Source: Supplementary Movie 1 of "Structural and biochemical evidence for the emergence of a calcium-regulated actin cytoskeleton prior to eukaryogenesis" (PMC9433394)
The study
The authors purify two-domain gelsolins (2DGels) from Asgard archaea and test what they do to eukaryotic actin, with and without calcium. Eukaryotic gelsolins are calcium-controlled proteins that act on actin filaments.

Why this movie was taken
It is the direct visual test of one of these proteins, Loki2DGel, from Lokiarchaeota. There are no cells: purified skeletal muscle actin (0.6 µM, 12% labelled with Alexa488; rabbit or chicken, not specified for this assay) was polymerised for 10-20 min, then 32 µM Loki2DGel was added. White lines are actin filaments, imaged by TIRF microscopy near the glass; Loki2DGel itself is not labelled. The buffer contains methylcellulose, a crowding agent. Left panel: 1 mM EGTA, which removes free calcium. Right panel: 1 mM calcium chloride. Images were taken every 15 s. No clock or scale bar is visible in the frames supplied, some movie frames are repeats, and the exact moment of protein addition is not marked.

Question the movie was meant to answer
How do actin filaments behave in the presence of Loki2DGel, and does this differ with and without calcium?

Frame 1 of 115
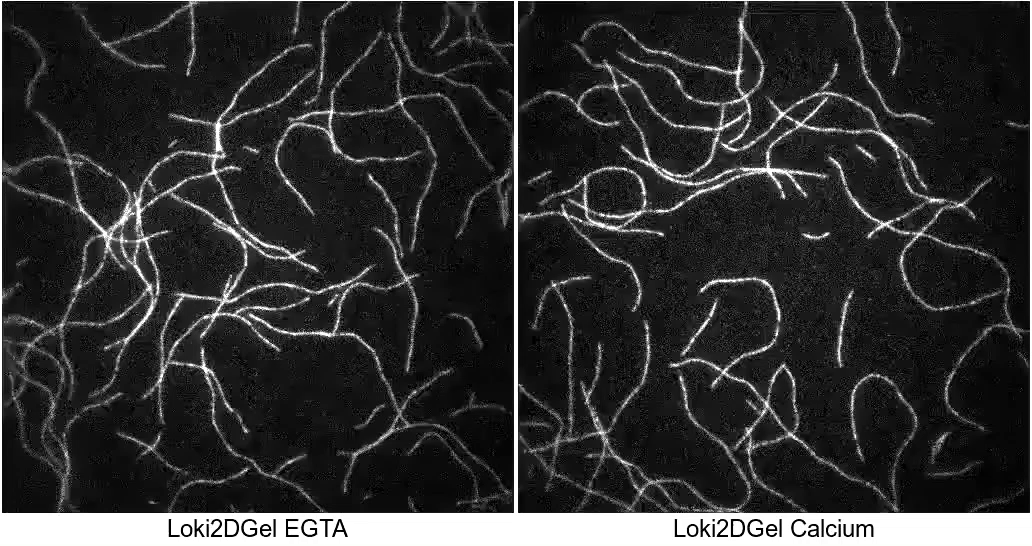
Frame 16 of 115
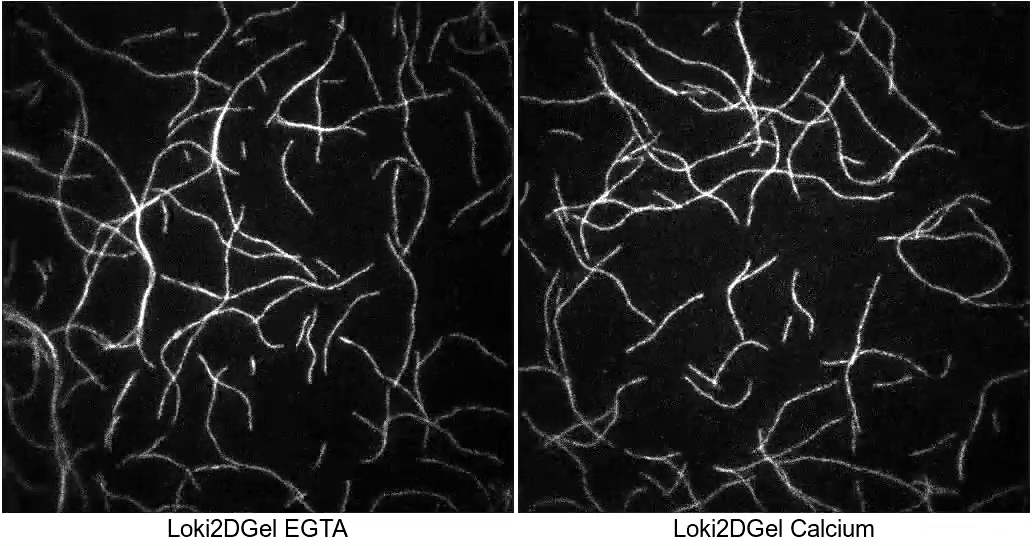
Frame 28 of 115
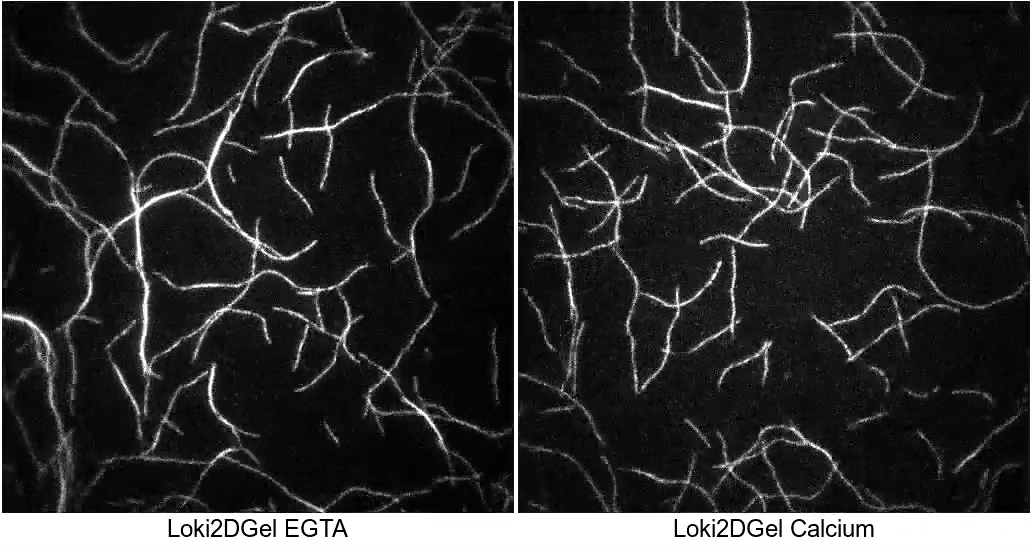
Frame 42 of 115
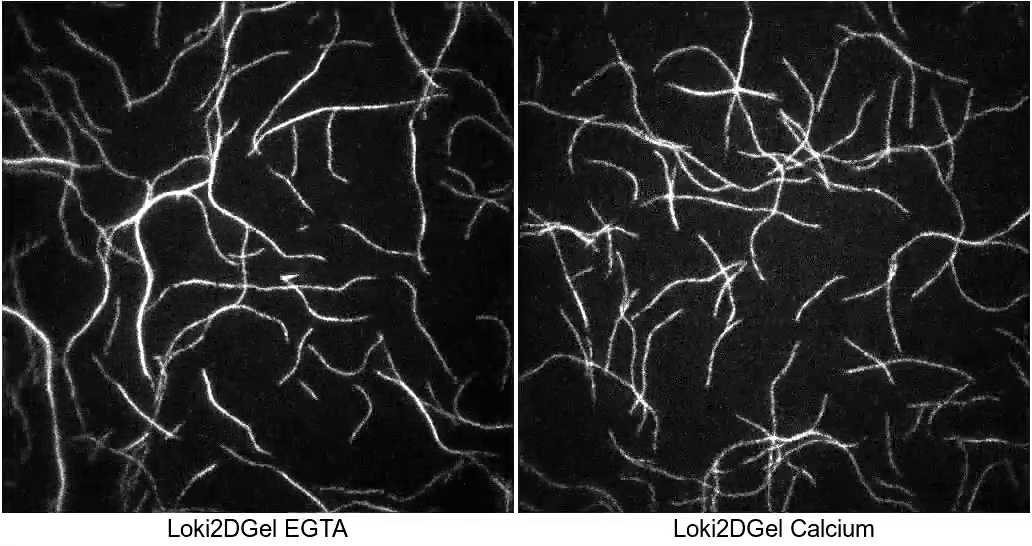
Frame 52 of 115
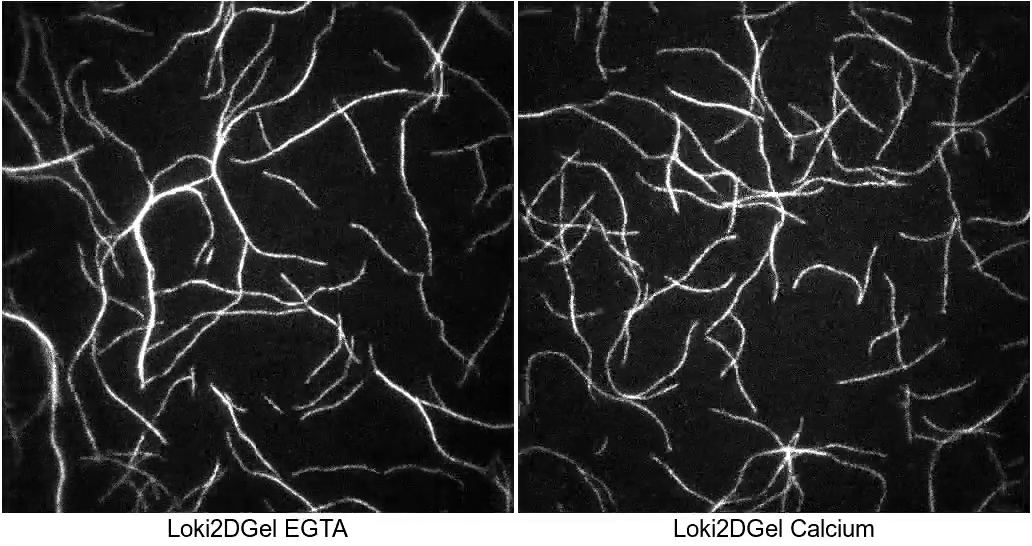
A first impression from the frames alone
Filament length in calcium seems to fall early and then recover. Seen: in frames 1-10 the upper calcium filaments are long arcs spanning much of the field. By about frames 27-43 most are shorter separate pieces. From about frames 56-66 long curved filaments are common again, and the notes report a near doubling of visible length by the end. Inference: an early round of breakage, by weak severing or bending, may be followed by end-to-end annealing, slow growth or arrival of other filaments. Recovery would be odd if Loki2DGel, at about fifty times the actin concentration, stably capped every barbed end. The notes treat early fragmentation and late accumulation separately and do not consider a non-monotonic length history.

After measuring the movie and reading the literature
Actin filaments break early, then regain length
In the Loki gelsolin movie actin filaments break into shorter pieces within minutes and their estimated mean length then rises again, but the same happens in the one field without calcium, there is no gelsolin-free control, and neither the cause of breakage nor the way length returns is established.

Two tests this question needs cannot be run: there is no gelsolin-free actin movie, and filaments were not labelled in two colours. A third, whether single pieces grow, I ran and it found nothing (20 matched pairs in calcium, 49 in EGTA), though it was too coarse to see the expected pixel per frame.

The early breakage is real. A long hook in the calcium field parts by frame 11 and its arch breaks by frame 15. Across the field free ends rise from 80 to 116 while total filament length stays level; estimated mean length falls from 147 to about 103 pixels, in 4 of 4 quadrants, and matching the noise of all frames does not remove it.

The return is real in direction, uncertain in size. The ends-based mean is back at 136 pixels by 10-13 minutes, rising in 4 of 4 quadrants, and simulation shows the measure tolerates random crowding. Traces through crossings recover only partly, more than simulated crowding explains, so filaments lying side by side may be hiding ends.

The EGTA panel does the same, 134 to 113 to 136 pixels, also in 4 of 4 quadrants, one of them marginal. With 2 of 2 panels alike the dip is not shown to be a calcium response. Its cause is open. Light, flow or bending is simplest, and bulk EGTA assays show no severing by Loki2DGel. Against that, filaments with MKD1 in EGTA, imaged by the same assay, do not dip, although they are shorter and sparser.

The way length returns may differ between buffers. In calcium total length rises 21% without more ends, which joining alone would not give, so growth is favoured; the paper's bulk data agree that Loki2DGel does not block assembly. In EGTA length rises only 4% while ends fall 13%, which suits joining or bundling, as the authors state. Landing filaments add later. The first reader's puzzle assumed stable capping of every end, which the paper never showed for this protein.

No other movie repeats the pattern, 0 of 3. The paper prints stills of it in Fig. 5e and mentions annealing in EGTA, but I found no account of breakage or of length over time. Recovery of fragmented actin, and its block by capping gelsolin domains, is known from Flightless-I. What remains is a modest new instance, from one field per condition. An actin-alone movie under the same light, in both buffers, would decide whether Loki2DGel has any part in it.

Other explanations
Recovery. (1) End-to-end annealing, or lateral bundling that hides ends, as main cause: about 30%, and the better fit in EGTA, where ends fall 13% and length gains 4%; the authors say filaments annealed into bundles there. Against in calcium: length rises 21%. (2) Landing or entry of filaments: about 15%; total length nearly doubles by 20 min, but ends fall 116 to 102 during the recovery window. (3) Mostly crowding illusion: about 10%; traces support it, simulation and 8 of 8 quadrants speak against it.
Dip as display, noise or compression artefact: rejected by scaling, smoothing, noise matching and visible breaks.
Cause of breakage. (a) Light, mixing flow or bending: about 55%. For: both buffers alike; Loki2DGel does not sever in bulk. Against: MKD1 EGTA filaments, under similar imaging, show no dip and ends per length 0.0200 to 0.0204 with the scaled measure; an apparent gain with the raw threshold (0.0257 to 0.0286) did not survive. Those filaments are shorter and sparser. (b) Loki2DGel severing in both buffers: about 25%. Against: EGTA bulk curves show no faster assembly or clearly faster loss (10 and 1 µM), though the movie used 32 µM. (c) Extra calcium-driven Loki2DGel severing: about 20%. For: dip 30% v 15-19%, and a slightly earlier assembly onset in Fig. 4e. One field per condition cannot test it.

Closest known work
PMC7509490 (opened, passages), the nearest: sheared 0.5 µM actin regained length over 60 min by two-colour-proven annealing, blocked by capping Flightless-I GH1-3 domains; actin alone grew about 4.6 subunits/s. Same: fragmented actin recovers length, and a capping gelsolin domain would prevent it. Left as new: only that breakage and recovery are visible in an Asgard Loki2DGel movie in both buffers.
PMC9433394 (source, opened): same movie; states annealing and bundling in EGTA, no length history.
PMC9252579, severing and reannealing model, and PMC2443286, methylcellulose bundling of actin: abstracts only. The earlier Thor gelsolin study was not found by search.

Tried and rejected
Median traced length as sole test (crowding bias). Raw thresholds (early frames differ in background and noise; redone with scaling, smoothing and noise matching). My earlier use of MKD1 EGTA as evidence for a general breakage rate: withdrawn, it vanished with the scaled measure. Calcium-specific reading: not supported, EGTA dips too. Matching isolated pieces for growth: no lengthening, test too weak. Late EGTA rods: undecided. Subunits/s not given, as no scale bar length was found for Fig. 5e. Light-damage literature: no direct match.

